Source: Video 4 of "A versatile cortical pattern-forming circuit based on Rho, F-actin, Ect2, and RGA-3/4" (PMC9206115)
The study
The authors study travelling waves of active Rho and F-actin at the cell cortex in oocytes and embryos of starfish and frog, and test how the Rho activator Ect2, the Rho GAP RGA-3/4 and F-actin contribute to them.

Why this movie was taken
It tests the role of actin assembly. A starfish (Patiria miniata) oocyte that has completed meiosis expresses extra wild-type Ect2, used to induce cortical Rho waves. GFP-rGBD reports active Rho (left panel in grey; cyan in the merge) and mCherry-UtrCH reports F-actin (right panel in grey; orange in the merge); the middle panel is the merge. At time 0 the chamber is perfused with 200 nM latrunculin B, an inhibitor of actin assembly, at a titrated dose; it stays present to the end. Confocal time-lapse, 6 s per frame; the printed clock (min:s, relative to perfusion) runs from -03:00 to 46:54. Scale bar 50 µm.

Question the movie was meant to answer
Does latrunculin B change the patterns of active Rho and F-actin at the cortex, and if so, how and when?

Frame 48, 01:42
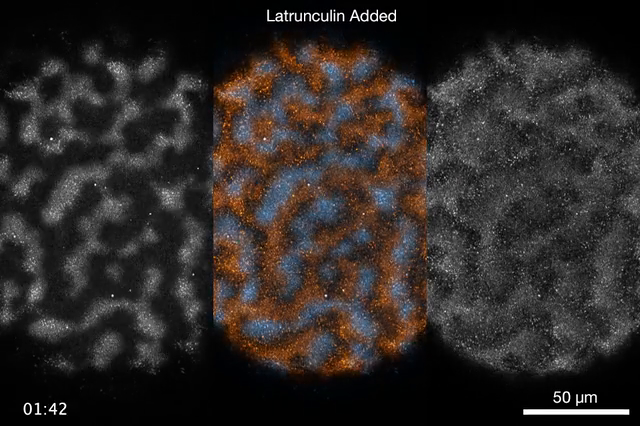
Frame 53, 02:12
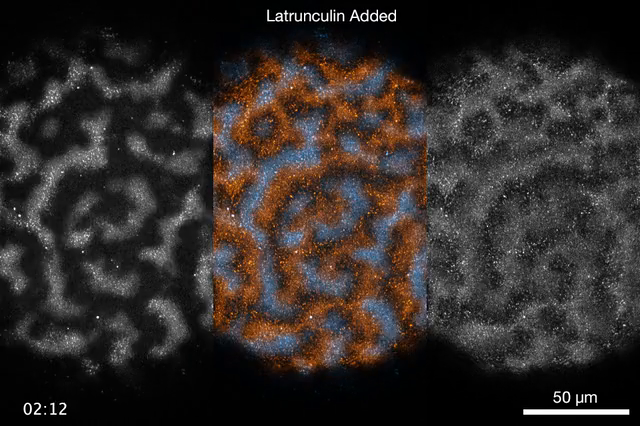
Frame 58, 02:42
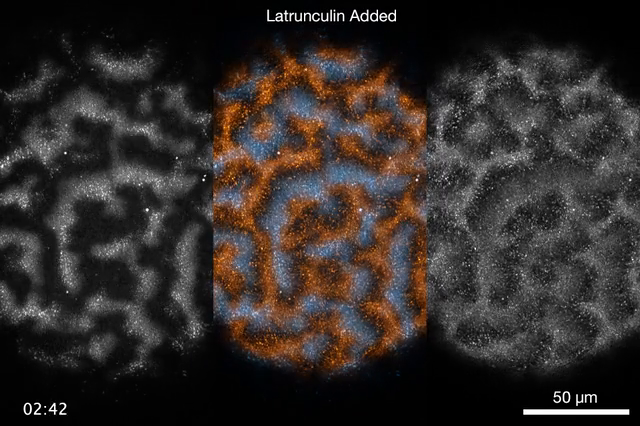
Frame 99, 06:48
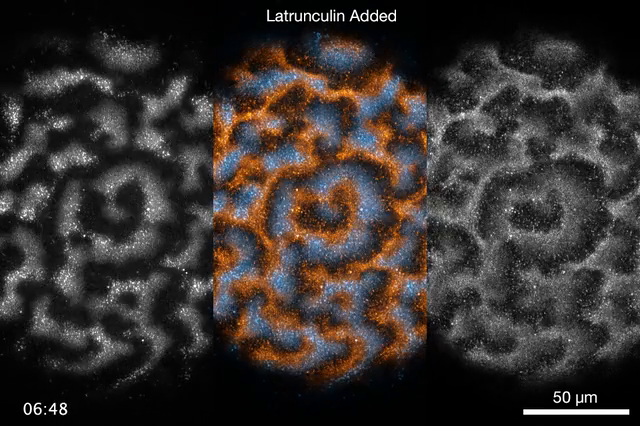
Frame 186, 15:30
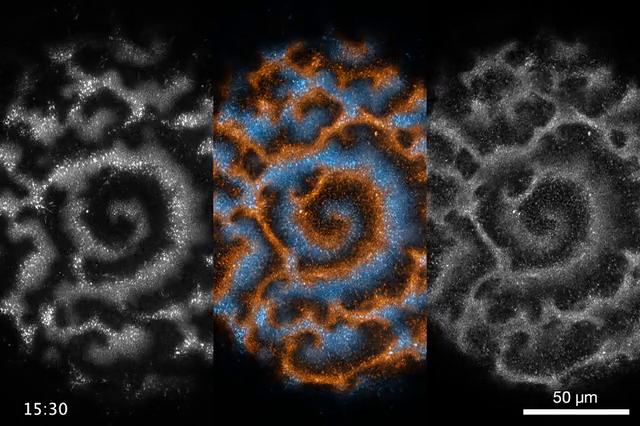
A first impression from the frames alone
An actin-assembly inhibitor is followed by stronger F-actin waves, not weaker ones. Seen: from about 02:12 the F-actin pattern changes from a diffuse meshwork to crisp, brighter strands. The notes put F-actin peaks about 50% above baseline by 06:48, Rho peaks about 30% above, and gaps nearly unchanged. A monomer sequesterer would be expected to lower peaks. Inference: a modest fall in actin feedback may let each Rho pulse grow until its extra drive to formins outweighs the lost monomer. Alternatively, depolymerising a stable actin pool may free material for the wave pool. The effective dose-response would then be non-monotonic, with weak inhibition raising the F-actin amplitude. Perfusion, slow drift and refocusing are not excluded in this single oocyte.

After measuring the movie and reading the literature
Actin-blocking drug first brightens actin waves
In one starfish oocyte, adding a low dose of a drug that blocks actin assembly was followed within minutes by actin-probe waves about twice as tall, a larger rise than that of the Rho waves that drive them, but whether the drug itself caused this was not tested against plain perfusion.

No vehicle perfusion, second actin reporter or deep-plane imaging exists for this experiment in what I could open, so what follows establishes a sequence of events in one oocyte, not its cause.

The surprise is in the pixels. Latrunculin B binds actin monomers, yet the F-actin probe's waves became taller. The bright end of the UtrCH signal rose from 72 just before perfusion to 109 at 06:48, and active Rho from 82 to 108. UtrCH peaks and means rose in 15 of 15 blocks of cortex, so actin was not merely gathered into sharper lines. Early gaps held or dipped slightly, then sank.

Perfusion threw the oocyte out of focus for about 90 seconds. Refocusing is an unlikely explanation of the plateau: frames 1 and 33, with cap outlines close to frame 99, have much weaker F-actin peaks, and the probe's grain is steady. The pre-drug baseline was itself sinking, so the size of the rise depends on the reference frame: +52% from frame 30 (whole cortex), +37% from frame 1 (centre). Three of three undrugged oocytes only faded, but they were not perfused. One more latrunculin oocyte, in Fig. 2E, looks brighter by about 7 min.

The first reader proposed that weaker feedback lets Rho grow until it outweighs the lost monomer. Following single wave cycles, UtrCH amplitude rose 2.2-fold and Rho 1.36-fold; among cycles of equal Rho amplitude UtrCH was 1.7-1.8 times larger, and the ratio rose in 23 of 23 measurable blocks. UtrCH rose before Rho in 11 of 15 blocks, which is only suggestive. I re-simulated the paper's equations with its constants. Cutting assembly lifts the F-actin peak slightly, so part of the paradox is ordinary activator-inhibitor behaviour, but the model's actin per Rho falls. Rho can contribute; it does not look sufficient.

The mechanism is open. Actin freed elsewhere could feed the waves, but gaps in the imaged plane do not empty first. UtrCH freed from filaments elsewhere could make unchanged waves look brighter. The later decline is mixed with bleaching and says nothing firm about dose.

The paper states that F-actin waves narrow and Rho waves brighten and broaden. Its stills show the brighter F-actin, but I found no text or plot of F-actin intensity or actin per Rho. A review reports stronger Rho waves after latrunculin; the 2015 original was not readable here. I viewed Fig. 2 early, before finishing the measurements.

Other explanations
Percentages overlap because causes can combine.
1. Rho-first (first reader's main idea): weaker feedback lets Rho grow and drives more actin. For: Rho rises, and my re-simulation of the paper's equations gives higher F peaks when assembly is cut (x0.7: 7.12 -> 7.58); at x0.5 with beta 1 even F amplitude rises a little (5.74 -> 6.15). Against: the model's F/Rho ratio falls (1.89 -> 1.57 at x0.7) or, with faster disassembly, is flat to slightly lower, while the observed ratio rises 1.6-fold. Contributes; sole cause 20%. The simulation uses frog parameters, one noise seed, and limited settings.
2. Freed stable actin feeds waves. For: gaps fall later. Against: gaps are x0.80-1.00 while peaks are already x1.24-1.54, and late gap loss is mixed with bleaching. Out-of-plane donor 30%, visible in-plane donor 10%.
3. UtrCH redistribution: filaments lost elsewhere free a limited probe. Fits the higher mean and UtrCH-specific gain; not excluded, 35%. RGA-3/4 R96E also looks brighter in Fig. 2E, mildly against.
4. Focus: explains the dip and part of the recovery in frames 34-50; unlikely to give the level above frame 33 or the unequal rise of the two probes, 15% as main cause.
5. Vehicle, mechanical or temperature effect of flooding: untested, 20%.
6. In-plane compaction by contraction: collision lines sharpen, but mean and spiral fronts rise too; minor.

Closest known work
Nearest: PMC9206115 (opened; the source): same movie; Rho brightening and F-actin narrowing stated, F-actin brightening visible only in stills. Left as new: the measured F-actin rise, and that it exceeds what matched Rho pulses gave before the drug.
PMC4905281 (opened by keyword): review of Bement et al. 2015; local latrunculin raises Rho wave amplitude and wavelength. Same drug and circuit; no F-actin rise in the passages returned.
Bement et al. 2015: the id I tried (PMC4849138, recalled from memory) was not open, so a prior report there is not excluded.
PMC2570615 (opened by keyword): LAT-A at 3 uM in starfish eggs described as reducing cortical actin; higher dose, no waves.
PMC7158055 (opened by keyword): latrunculin A causes Ca2+ rises in mature starfish eggs, a possible side route.
PMC11378572 (opened by keyword): mast-cell actin waves, formin and Arp2/3 competition; no latrunculin result in the passages returned.
PMC6586355 (abstract only): actin networks compete for a shared pool; plausibility only.
PMC12324453 and PMC10918254 (opened by keyword): no latrunculin passage.

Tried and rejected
Refocus as full cause: disfavoured by near-matched cap outlines (frames 1 and 33 vs 99) and steady UtrCH grain. General upward drift: not seen in no-drug oocytes, though these were not perfused and V3 is a three-plane projection. Collision-line compaction only: spiral region peak still rises x1.43. Rho strength alone: disfavoured by matched-Rho bins. Early depletion of in-plane gaps: not seen. Published model: F-peak sign right, gain wrong. Dropped: 'F-actin leads Rho' as a firm claim (11 of 15 blocks, early frames partly defocused), and any late dose-response (confounded by bleaching).

